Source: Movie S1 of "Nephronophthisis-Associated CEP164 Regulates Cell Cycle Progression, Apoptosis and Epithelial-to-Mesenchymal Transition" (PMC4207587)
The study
The authors lower CEP164 with siRNA in cultured cells and in zebrafish, and test what this protein, already linked to cilia and DNA damage signalling, does in cells.

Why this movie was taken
It is the control half of a pair. Unsynchronised human retinal pigment epithelial (RPE) cells were transfected with non-targeting siRNA (siControl) and filmed live; the partner movie shows cells given CEP164 siRNA. The cells stably express the FUCCI cell cycle reporters: mKO2-hCdt1(30/120), red, in G1 and early S phase; mAG-hGem(1/110), green, through S and G2. Cells with both look yellow/orange and were classed as early S; the paper describes mitotic cells as non-fluorescent. Colours lie over a grey transmitted-light image. Single panel, 10× lens, one image every 15 min for 72 h, starting about 7 h or more after transfection, in medium with 6% serum. No clock or scale bar is visible in the frames supplied.

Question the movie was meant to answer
How do control cells and their daughters behave and move through the cell cycle over three days, as a baseline for comparison?

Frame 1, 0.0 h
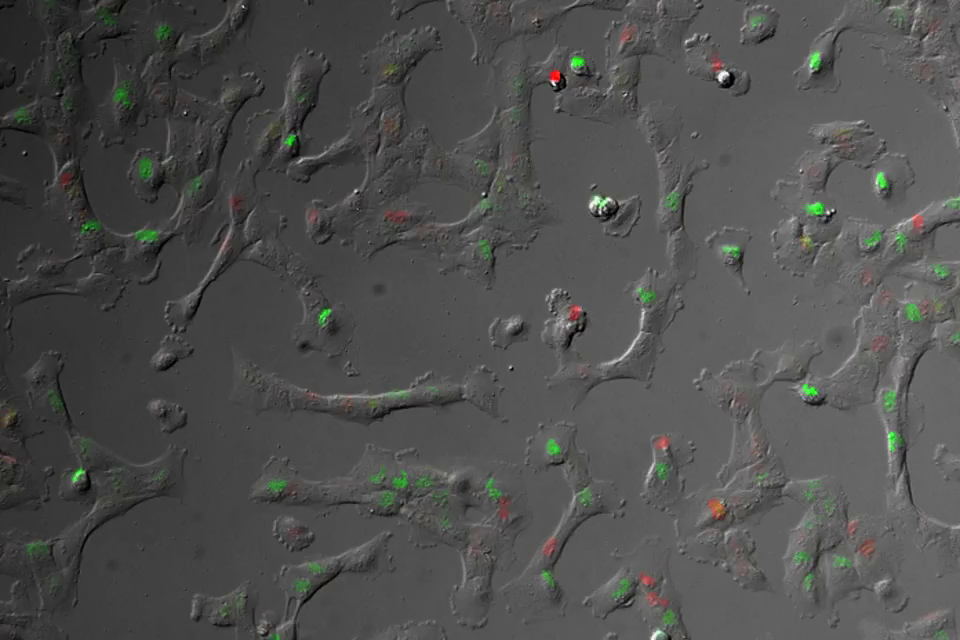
These are human retinal pigment epithelial cells, an adherent line that divides in serum, and each nucleus carries two reporters of its own protein-destruction machinery. In G1 the APC/C ubiquitin ligase destroys the geminin fragment while the Cdt1 fragment accumulates. Once S phase is under way, SCF-Skp2 removes the Cdt1 fragment and geminin builds up until the APC/C clears it again around mitotic exit. A healthy lineage should therefore pass from Cdt1 signal, through a brief overlap, to geminin signal, then divide into two daughters that restart with Cdt1. Non-targeting siRNA should leave CEP164 in place, so the cells set the baseline for cycle timing, division and survival.

At the start the population is unsynchronised: geminin-positive nuclei (S/G2) appear to outnumber Cdt1-positive ones (G1), a few carry both, as expected in early S, and some cells show little of either. Signal strength varies widely, probably reflecting reporter expression as well as phase. The culture is subconfluent, with cells spread in cords and small islands around bare substrate, their ruffled margins suggesting active lamellipodia. A few cells are compact and refractile; one frame cannot tell whether they are entering mitosis, loosely attached or dying after transfection.

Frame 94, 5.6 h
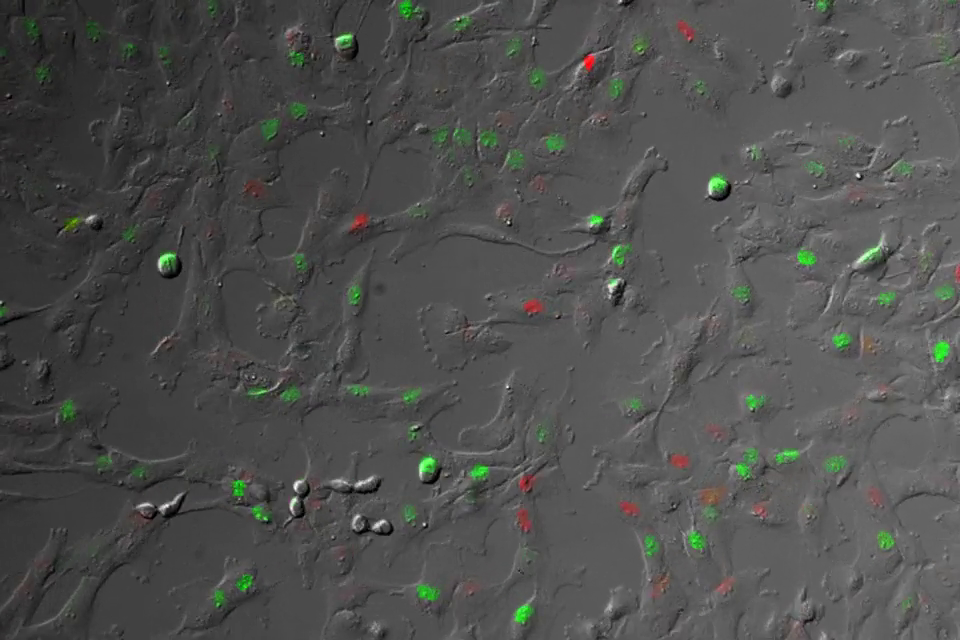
The control cells are moving steadily out of G2 and through mitosis. Geminin-positive cells pull in their edges and round up, some still tethered by a thin process. In one rounded cell a bar that is probably the metaphase plate crosses the body, with geminin signal spread around it, as expected after nuclear envelope breakdown.

Within about an hour, such cells give way to tight refractile pairs with almost no signal, fitting APC/C destruction of geminin at mitotic exit. Mitotic cells are therefore not dark throughout: rounded ones keep geminin, and pairs have lost it. Daughters flatten within about another hour, probably rebuilding adhesions, and newborn cells stay dim because Cdt1 reporter must accumulate.

Divisions recur throughout, and several pairs sit close together at 5.6 h; the S/G2-rich start, perhaps from replating or serum, could explain this. Division and spreading are filling the bare substrate. Many of the early compact geminin-positive cells were probably entering mitosis rather than dying.

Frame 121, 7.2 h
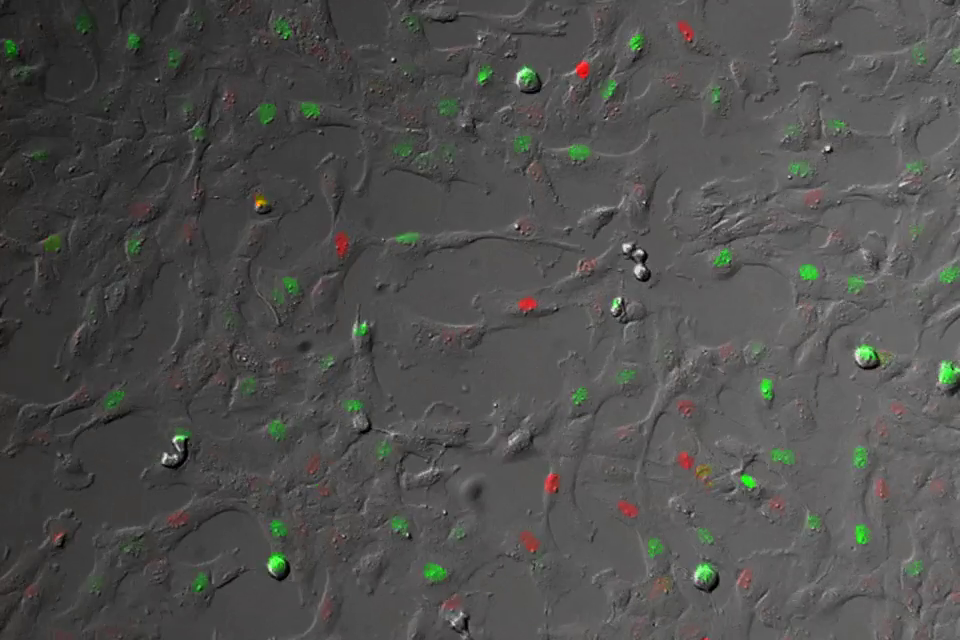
The S/G2-rich population keeps feeding cells through mitosis, and single cells now show how fast this is. Two rounded geminin-positive cells present at 5.6 h become dark pairs within about 15 min, and their daughters are spreading by about 6.1 h. On the right, another cell rounds, loses most geminin while still undivided, then splits. This order fits APC/C-Cdc20 acting around anaphase onset, before cytokinesis finishes.

Nearby, a cell with little visible geminin rounds, divides and re-spreads over about an hour, so weak reporter expression can hide a cycling cell. Cdt1-positive neighbours largely keep their signal, as expected if G1 lasts hours. Freshly rounded geminin-positive cells at 7.2 h supply the next divisions.

Geminin signal fell across the field near 7.0 h and recovered by 7.2 h, an acquisition lapse rather than degradation. One compact cell near the centre stays refractile throughout without dividing, so it may be stalled or dying.

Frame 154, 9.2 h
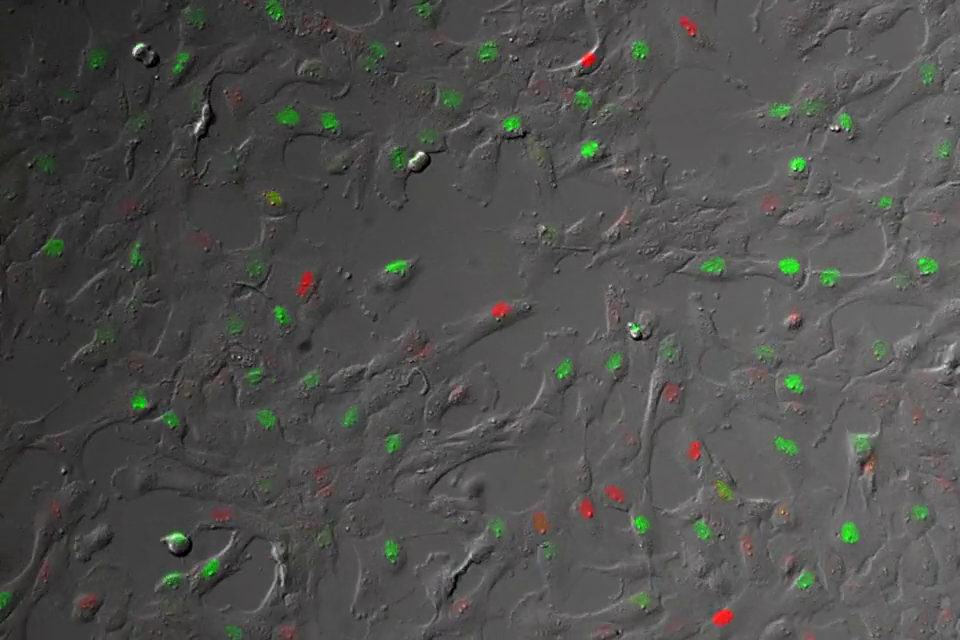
The control cells keep passing from G2 through mitosis into G1, and one cell shows the whole sequence. On the right of the field, a spread, geminin-positive cell starts withdrawing its processes near 7.6 h. It is round and still geminin-positive from 7.9 to 8.2 h, is a dark, separated pair by 8.5 h and is largely flat by 9.2 h. Mitosis thus takes under an hour after rounding, fitting prompt spindle-checkpoint satisfaction and APC/C activation. The rounded cells seen at 7.2 h have also divided.

Another geminin-positive cell there contracts by 9.2 h as its compact nuclear signal becomes fainter and more diffuse, probably because nuclear envelope breakdown dilutes the reporter through the cytoplasm.

Most bright Cdt1-positive cells keep their signal, consistent with a longer G1. One Cdt1-positive cell instead becomes compact and refractile, perhaps detaching or dying. The stalled cell near the centre remains small with geminin specks and has not divided, making death or arrest more likely.

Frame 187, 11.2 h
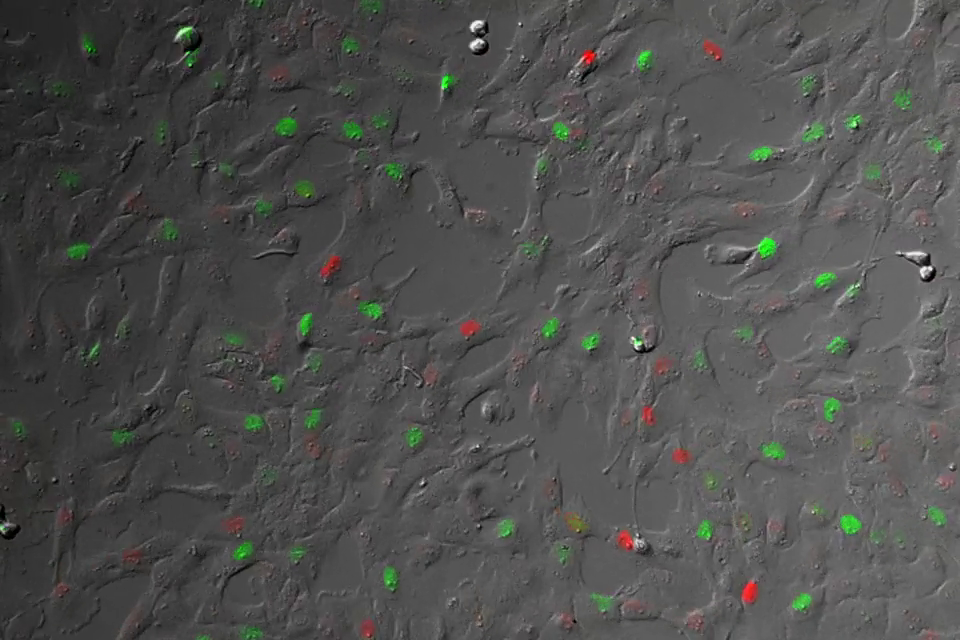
The control cells keep cycling at both ends: G2 cells divide while G1 cells begin to enter S phase. Just above the stalled cell, a spread geminin-positive cell pulls in along its neighbours' axis by 9.5 h. It is round with almost no geminin by 9.9 h, and its daughters separate along that same axis by 10.2 h. Retraction fibres probably orient the spindle and guide re-spreading, as known in other adherent cells.

At least six other cells divide, including the fainter, contracted one at 9.2 h, which is a dark pair by 9.5 h; this supports reporter dilution at envelope breakdown. In the lower field, one daughter stretches away along an old process while its sister stays compact at 11.2 h, so sisters can re-attach unequally.

Two cells carrying both reporters lose Cdt1 signal, and a third, mainly Cdt1-positive, gains geminin. Such gradual exchange fits APC/C inactivation followed by SCF-Skp2 activity. The stalled cell is unchanged.

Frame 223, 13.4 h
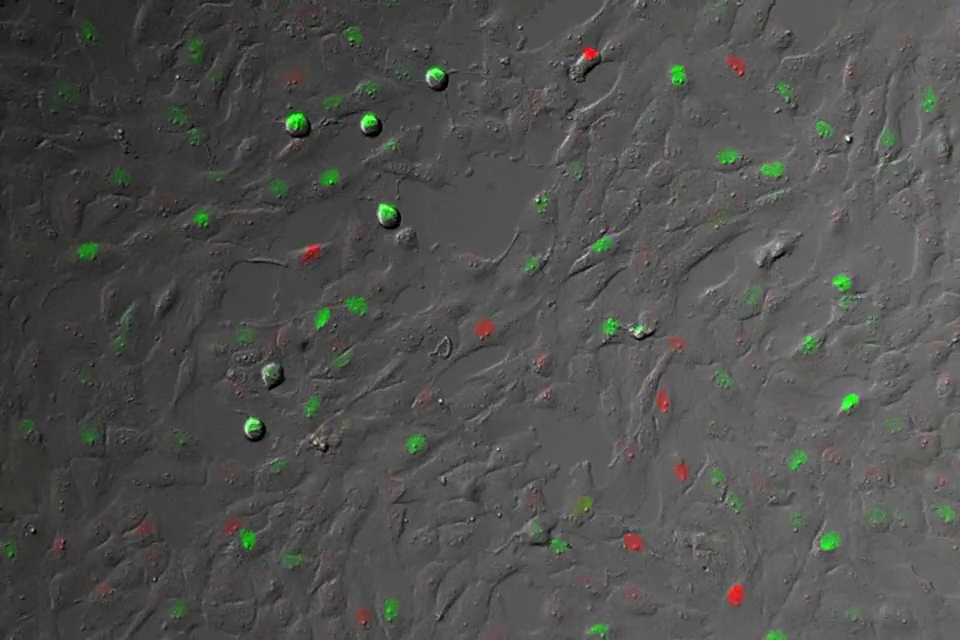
The control cells send another wave out of G2. At the edge of the bare patch right of centre, an elongated geminin-positive cell rounds by 12.3 h, loses part of its geminin by 12.6 h, and by 13.0 h is a dark dumbbell of daughters re-spreading. At least three other cells divide. In the lower field, the sister that lagged at 11.2 h has flattened by 11.9 h, so its delay was brief.

By 13.4 h six cells are rounded in the left half, most still rich in geminin, so they have probably not yet reached anaphase. Two were flat neighbours at 11.2 h and round together, perhaps as sisters with inherited cycle timing; chance clustering is also possible.

Just below this group, a cell breaks into refractile blebs by 11.9 h and stays as a granular remnant, most likely apoptosis: baseline death is not zero. A faintly Cdt1-positive cell on the right gains weak geminin, consistent with S-phase entry. The stalled cell becomes more irregular but does not divide.

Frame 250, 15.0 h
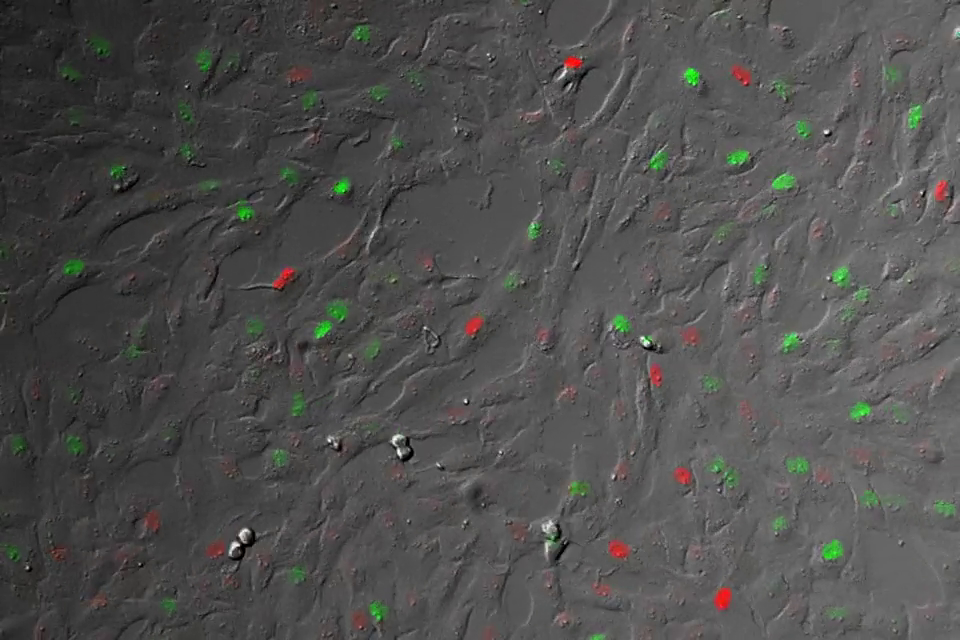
The control cells have emptied the mitotic pool seen at 13.4 h: all six rounded cells divide by 13.9 h, losing geminin as they split, and most daughters are flattening by 14.2 h. This supports reading them as pre-anaphase cells that soon satisfied the spindle checkpoint.

G2 cells replace them. In the lower left and lower centre, two well-separated geminin-positive cells contract by 14.2 h, are round at 14.4 h and dark pairs by 14.7 h. With no contact between them, this timing is probably chance. A third cell divides at the right edge; the bright Cdt1-positive cell arriving beside its daughters is probably a migrant, since newborn cells are dim.

Lower right of centre, a rounded cell beside a flat geminin-positive neighbour divides by 13.9 h. The geminin signal that persists among its refractile daughters probably belongs to that neighbour, which is itself pulling in by 14.7 h, perhaps toward its own mitosis. Just above, a dual-reporter nucleus becomes mostly geminin-positive, fitting Cdt1 destruction in S phase. The apoptotic remnant condenses; the stalled cell does not divide.

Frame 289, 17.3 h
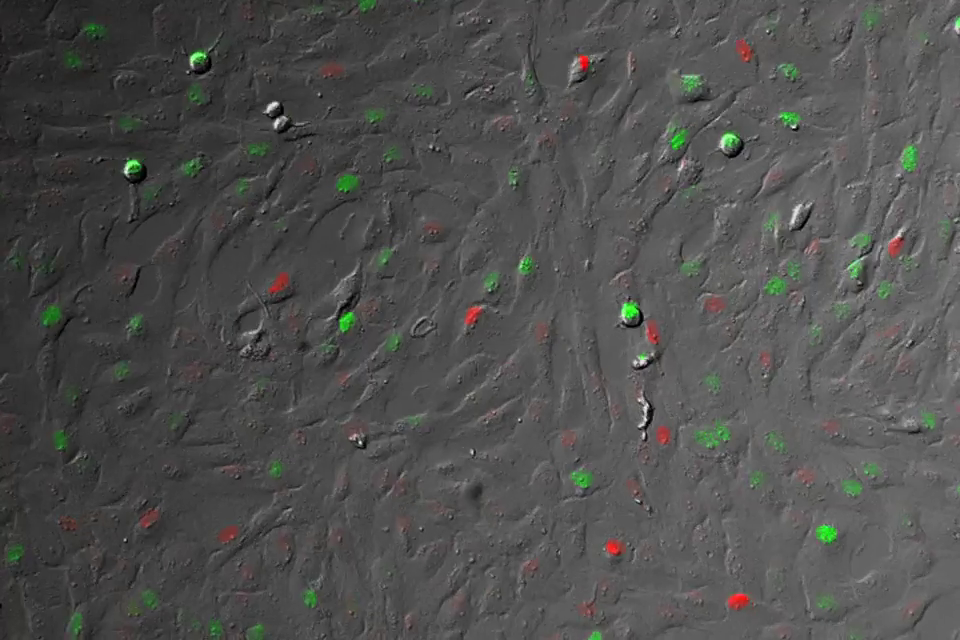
The control cells keep pouring out of G2: at least six divide, and the daughters are occupying ground that was bare. On the right, a geminin-positive cell contracts by 16.1 h with a long process still attached. It is a dark pair along that process at 16.5 h and nearly flat by 17.3 h, again fitting retraction fibres guiding division and re-spreading. In the left centre, one of two touching geminin-positive cells divides by 16.5 h while the other stays geminin-positive, so contact does not synchronise mitosis.

In the lower field, the geminin-positive neighbour of the cell that divided at 13.9 h rounds fully at 15.0 h and is a dark dumbbell by 15.2-15.5 h. Two adjacent cells thus pass through mitosis little more than an hour apart, each clearing its own geminin.

A slender cell below the stalled one narrows by 16.5 h and is a refractile, beaded strand by 17.0 h, probably detaching and dying. Its neighbour above the stalled cell rounds normally with strong geminin, so the damage looks local to individual cells. Four rounded geminin-positive cells are next to divide.

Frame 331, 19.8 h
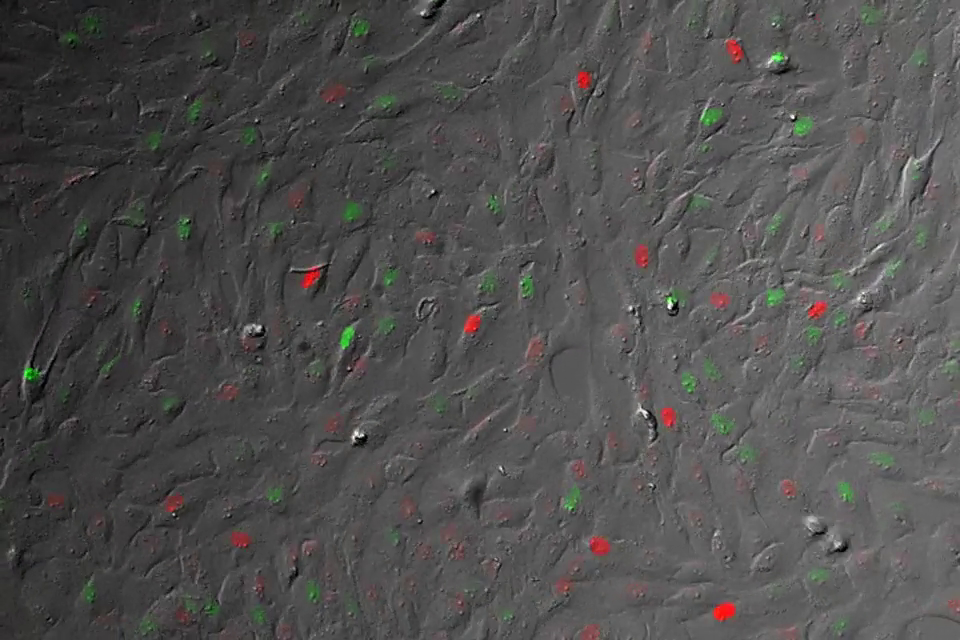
The control cells empty this mitotic pool too: three of the four rounded cells are dark pairs by 17.6 h. The fourth, above the stalled cell, is still bright at 17.4 h and irregular with no visible geminin one image later. It is a compact two-part body at about 18 h and largely flat by 18.6 h, so it probably completed division. Geminin also dims in nuclei across the field from 17.6 to 18.5 h and returns at 18.7 h, an acquisition lapse, but flat neighbours stay visible, so these complete losses still fit APC/C activity.

Entry into mitosis is more variable than exit. In the lower right, a geminin-positive cell contracts by 17.7 h but is fully round only at 19.0 h. It is a dark pair by 19.4 h, and its daughters are settling by 19.8 h. Slow adhesion release or a longer prophase could explain the delay; APC/C activation then looks prompt. In the lower left, at least three more cells divide by 19.0 h.

At 19.8 h few rounded cells remain and faint Cdt1-positive nuclei are common, fitting earlier daughters entering G1. Cdt1 signal vanishes field-wide at 19.4 h and returns, another lapse. The stalled cell shifts with its neighbours, perhaps dragged; the beaded strand persists.

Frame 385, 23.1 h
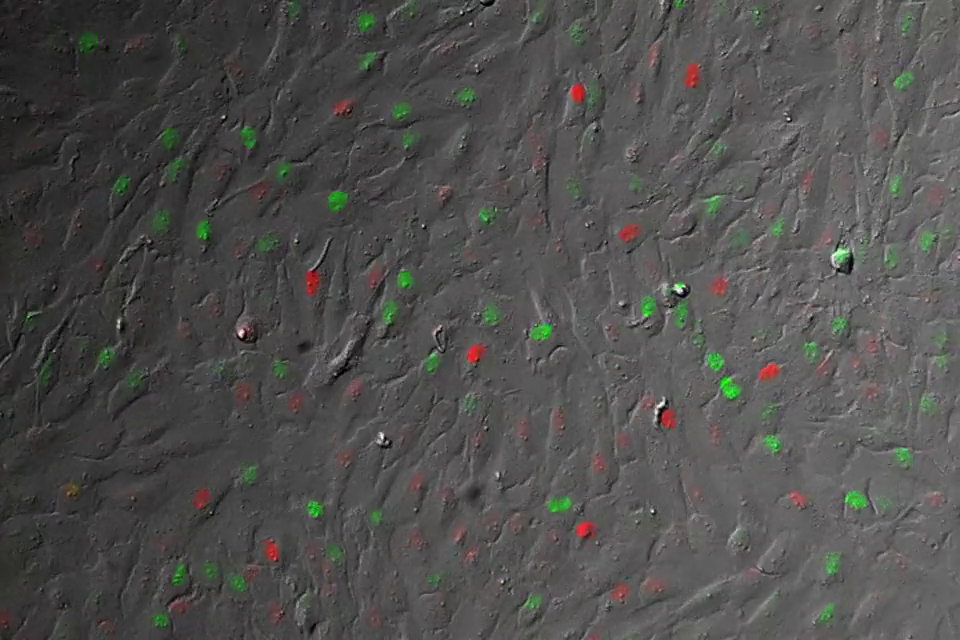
The control cells keep dividing, but fewer are in mitosis than on previous passes: at least seven divide over this interval, and by 23.1 h only one clear rounded, geminin-positive cell remains, on the right. Geminin-positive nuclei are about as numerous as at the start, so this lull is not exhaustion of the S/G2 pool; few cells simply happen to be reaching mitosis now. At the left edge a slender geminin-positive cell is round at 20.4 and 20.9 h and a dark pair by 21.5 h. Another, right of the stalled cell, is round at 20.9-21.1 h, a dark pair by 21.5 h and flat by 22.6 h, consistent with geminin destruction at mitotic exit. Geminin signal also drops field-wide at 21.7 h and returns, an acquisition lapse.

Many flat cells hold strong nuclear geminin at 23.1 h, including two that draw close below the stalled cell, as expected if they are advancing through S/G2. A dual-reporter nucleus at the lower left fits early S. Some may be early daughters re-entering S phase, though lineages are not traced here. The brightest Cdt1-positive cells largely persist, suggesting long G1. The stalled cell only shifts, and a refractile, faintly Cdt1-positive cell on the left does not divide.

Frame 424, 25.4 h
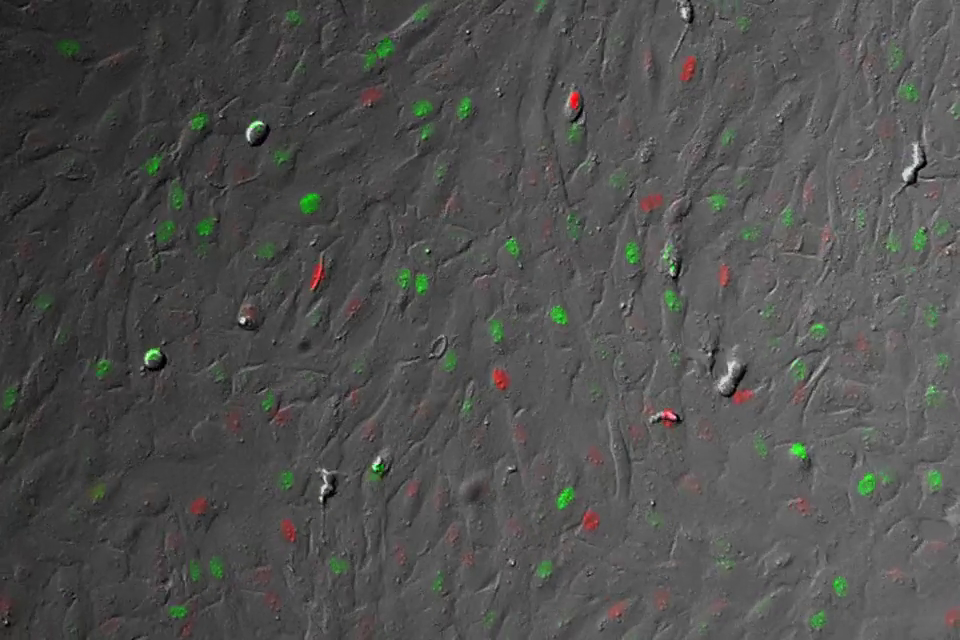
The control cells start another burst of mitosis, with at least eight dividing, drawn from the large geminin-positive pool present at 23.1 h. The dividing cells may have started in G1 or be early daughters in a second cycle; untraced lineages cannot separate these.

Of the two touching geminin-positive cells below the stalled one, the upper rounds by 24.3 h and is dark and dividing by 25.0 h. The lower contracts at 24.7 h, rounds with strong geminin at 25.0 h and is a dark pair by 25.4 h. Each thus degrades geminin on its own clock; sisterhood could explain the near-match.

The dual-reporter nucleus at lower left shifts toward geminin, fitting Cdt1 destruction in S phase. One bright Cdt1-positive cell near the top becomes compact without visible geminin, more suggestive of detachment or stress than mitosis. The stalled cell lengthens and looks granular, perhaps degenerating.

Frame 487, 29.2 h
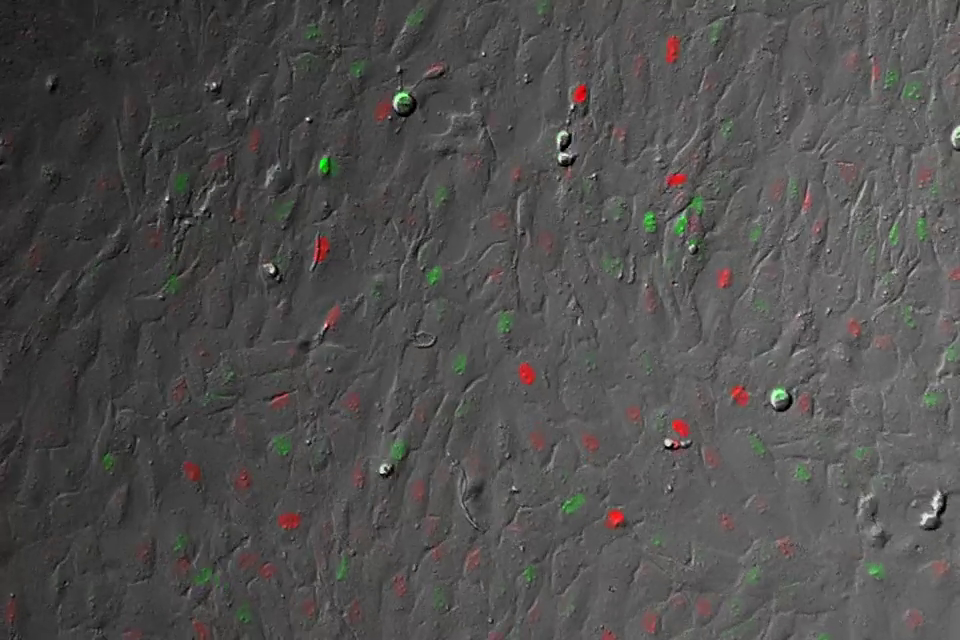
The control cells keep sending G2 cells through mitosis, with at least ten dividing, so early confluence has not stopped cycling. Geminin-positive nuclei look scarcer by 29.2 h, but this cannot be read as a shift toward G1: flat, non-dividing nuclei dim together across the field after about 28.2 h, to roughly two thirds of their earlier signal, so much of the loss is probably an imaging change.

Near the top, two adjacent geminin-positive cells are round at 28.0 h, have dark, irregular daughters at 28.6 h and are nearly flat by 29.2 h, when a neighbour is round. In the left centre, one of two touching geminin-positive cells is round at 27.3 h and a dark pair at 28.0 h, while its partner keeps geminin throughout, so neighbours again keep separate clocks.

The compact Cdt1-positive cell near the top flattens by about 26.7 h and stays Cdt1-positive, so the earlier suggestion of detachment was probably wrong. The stalled cell appears reduced to a small refractile remnant, supporting death.

